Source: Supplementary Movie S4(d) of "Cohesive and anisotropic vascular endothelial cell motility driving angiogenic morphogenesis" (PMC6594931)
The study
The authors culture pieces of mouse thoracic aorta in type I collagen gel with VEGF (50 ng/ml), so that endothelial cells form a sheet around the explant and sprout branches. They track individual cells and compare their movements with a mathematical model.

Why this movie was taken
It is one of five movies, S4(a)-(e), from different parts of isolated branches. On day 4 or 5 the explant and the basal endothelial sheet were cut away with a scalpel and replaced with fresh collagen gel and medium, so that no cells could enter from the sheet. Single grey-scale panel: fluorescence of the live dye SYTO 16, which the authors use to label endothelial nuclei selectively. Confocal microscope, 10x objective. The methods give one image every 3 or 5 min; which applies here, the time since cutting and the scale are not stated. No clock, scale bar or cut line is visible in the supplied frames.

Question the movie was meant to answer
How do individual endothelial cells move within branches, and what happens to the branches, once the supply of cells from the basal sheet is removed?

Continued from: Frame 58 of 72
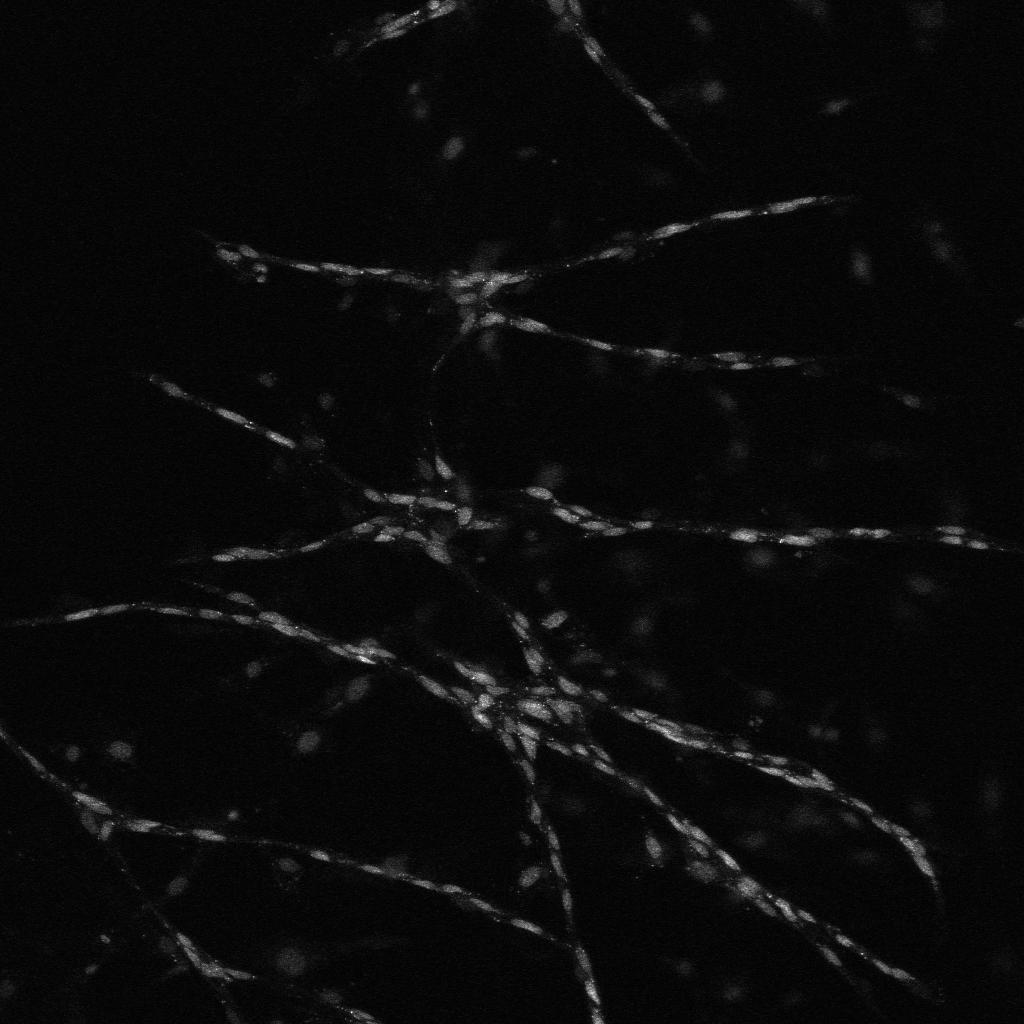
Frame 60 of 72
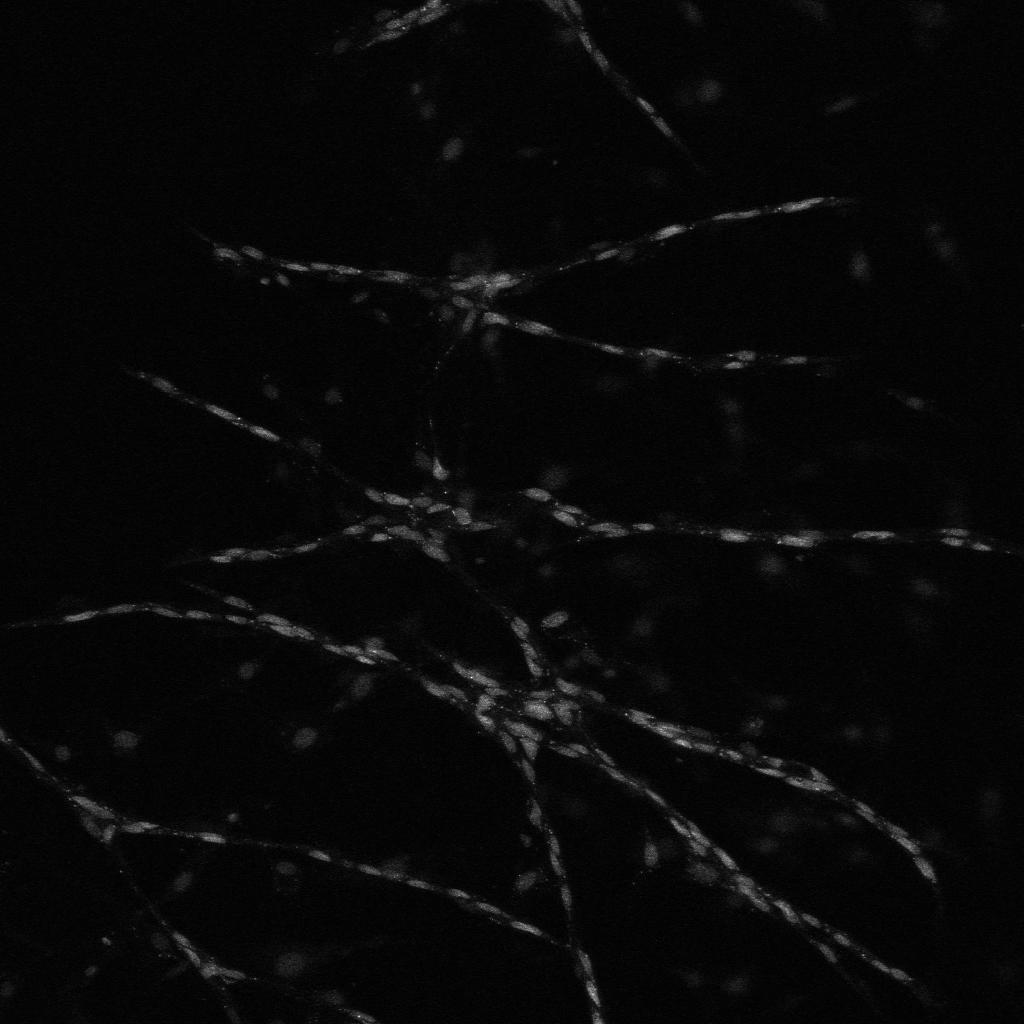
The endothelial cells mostly continue the outward runs they had begun, most clearly in the thin upper-left branch, where the three leading nuclei now move out together with the tip. The cells nearer the middle junction barely move, so this short extension stretches the nucleus-poor part behind the trio instead of drawing in followers. The leaders probably share polarity and stay mechanically coupled, but nuclear dye cannot show that.

In the lower right arm, inner cells and the new leader keep edging outward, supporting the reversal I noted, while the displaced leader travels back the other way and passes an outgoing cell. The middle branch still spreads internally, as one mid-branch nucleus slips back toward the junction while the next shifts slightly outward.

Below the upper left arm's tip, two small compact nuclei that had been touching move apart; they were already separate cells when they met, so this is contact and parting rather than a fresh division. In the curved link the thread begins to fade in its middle, though beaded ends remain at both junctions. The other link holds.

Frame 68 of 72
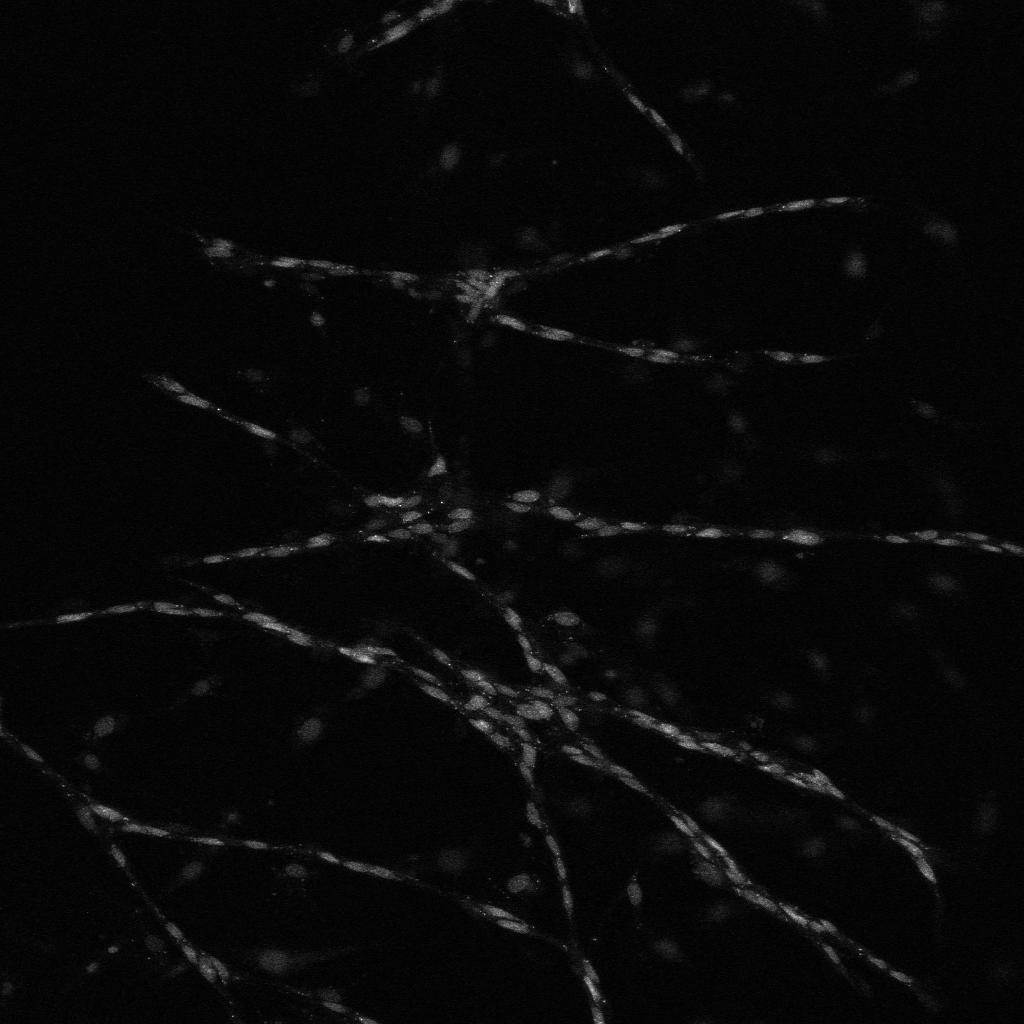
The endothelial cells now treat the two sparse links differently: one refills while the other probably parts. A nucleus from the edge of the middle junction crawls steadily down the strand toward the central junction, and the nearest central-side nucleus shifts up to meet it, reversing the long divergence there. In the curved link, the middle of the thread fades out first, then the upper end's bead draws back toward the upper junction by about one nuclear length, leaving a short process above the lower nucleus. Nuclei at both ends stay sharp, so progressive thinning and retraction fit better than a shift out of focus, though an extremely fine strand could persist unseen.

The cell beside the long lower right branch resumes moving and crosses open gel away from that branch, with thin processes reaching ahead. It now looks like a single departing cell rather than a sprout; whether it is endothelial is unknown.

In the thin upper-left branch, the tip and leading nucleus slip back while the second nucleus closes on it, so my idea of shared polarity among that trio was premature. The upper right and lower right arms lengthen with their leading nuclei, a gap opening behind the latter's pair.

The central junction also supplies a nucleus to a process beside the thick left branch, possibly a new sprout.

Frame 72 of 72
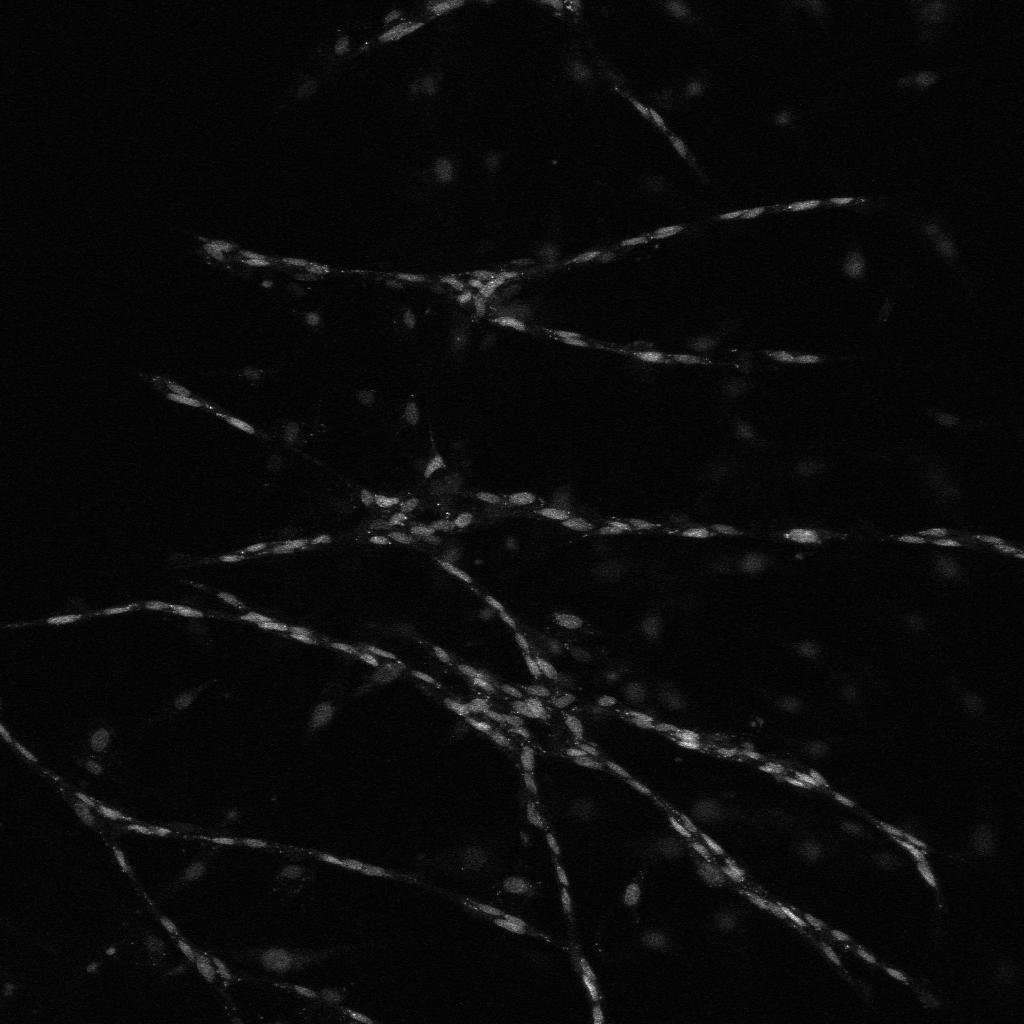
The endothelial cells finish closing one gap and start closing another, both by cells returning toward the middle junction. In the strand to the central junction, the upper nucleus now stalls while central-side nuclei climb toward it, leaving a nearly continuous file. At the middle branch's base, one of two overlapping nuclei slides inward and bridges the space beside the junction. In the lower right arm, inner cells move outward behind a stalled leading pair, narrowing its gap.

Gaps still open elsewhere: the thin upper-left branch's third nucleus advances toward the leaders, which now overlap, lengthening the nucleus-poor stretch behind. The curved link shows no thread across its middle; its lower nucleus keeps only a short process and the upper end has almost stopped drawing back, so it probably has parted. A dim cell of unknown identity descends below the upper junction.

Across this movie, cells without sheet supply kept reversing, passing one another and redistributing; branches lengthened or shortened independently, most staying connected. At the lower left contact, where two cells crossed into the descending branch, a thin process still spans the join; a shared lumen remains unproven.

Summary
Aortic endothelial cells form connected, matrix-embedded branches and probably crawl by polarised protrusion while junctions hold neighbours together. Exact times are unknown: 72 frames span about 3.5 h at 3-min or 6 h at 5-min intervals, with no stated start after cutting.

From frame 5, cells moved both ways along branches, even within one branch, and nuclei repeatedly passed one another, including at tips. The curved link between the upper and middle junctions was a thread by frame 16 and carried a nucleus across in frames 29-47. It faded in the middle from about frame 60 and had no visible continuous thread by frames 64-72. The strand between the middle and central junctions emptied by frame 38 and refilled in frames 68-72. Two nuclei crossed from the lower left branch into the descending branch (frames 24-29 and 38-42).

The thick left, upper left, upper right, thin upper-left and crowded branches ended longer, while the long lower right branch ended shorter. The topmost branch retracted, then regrew slightly beyond its start. One probable death occurred in frames 5-16. Cells outside the files divided in frames 5-8 and 51-58, and probably in frames 40-42.

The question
Partly answered. Without cells from the sheet, cells kept moving outward, backward and with reversals. Branches could still elongate, but unevenly: compare the crowded, upper right and thin upper-left branches in frames 1 and 72. Redistribution opened nucleus-poor gaps (frames 16, 38, 54), some of which refilled (frame 72). Most branches stayed continuous, although the curved link probably parted.

The movie alone cannot show whether cut branches elongate more slowly, because there is no uncut control here. Branches leave the field and the cut is not visible, so cells may enter from outside the view. Nuclear dye shows nuclei exchanging order in projection, but not how cell bodies slide past each other. Cell transfer at the lower left contact supports a joined path, but not a shared lumen.

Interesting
1. Tip cells changed places without fresh supply: upper left arm (frames 14-18), lower right arm (26-29, 53-57), thin upper-left branch (43-50) and topmost branch (50-54). Several displaced leaders then travelled back. Other assays report overtaking about every 3.7 h or 6-15 h (PMC4654812); the lower right arm's two exchanges are only about 1.4-2.3 h apart. I am fairly sure where brightness or length distinguishes the pair (frames 26-29), less sure elsewhere, because two nuclei could meet and rebound. Mosaic labels would decide.

2. Threads outlast the nuclei that travel them, but not forever. The curved link emptied, carried a cell, then lost its middle while its upper end drew back. Stretched processes might preserve routes until tension or detachment ends them. I am sure of the traffic, fairly sure of the parting. Membrane and collagen IV labels with full z-stacks would test this.

3. One rounded cell changes company: it leaves the side of the descending branch (frame 20), reaches the edge of the central junction (34), follows the long lower right branch (38-49), then crosses open gel alone (60-72). It could be a detaching endothelial cell, or a mural or other aortic cell using branches as guides. The track is continuous; identity is unknown. VE-cadherin and lineage reporters would decide.

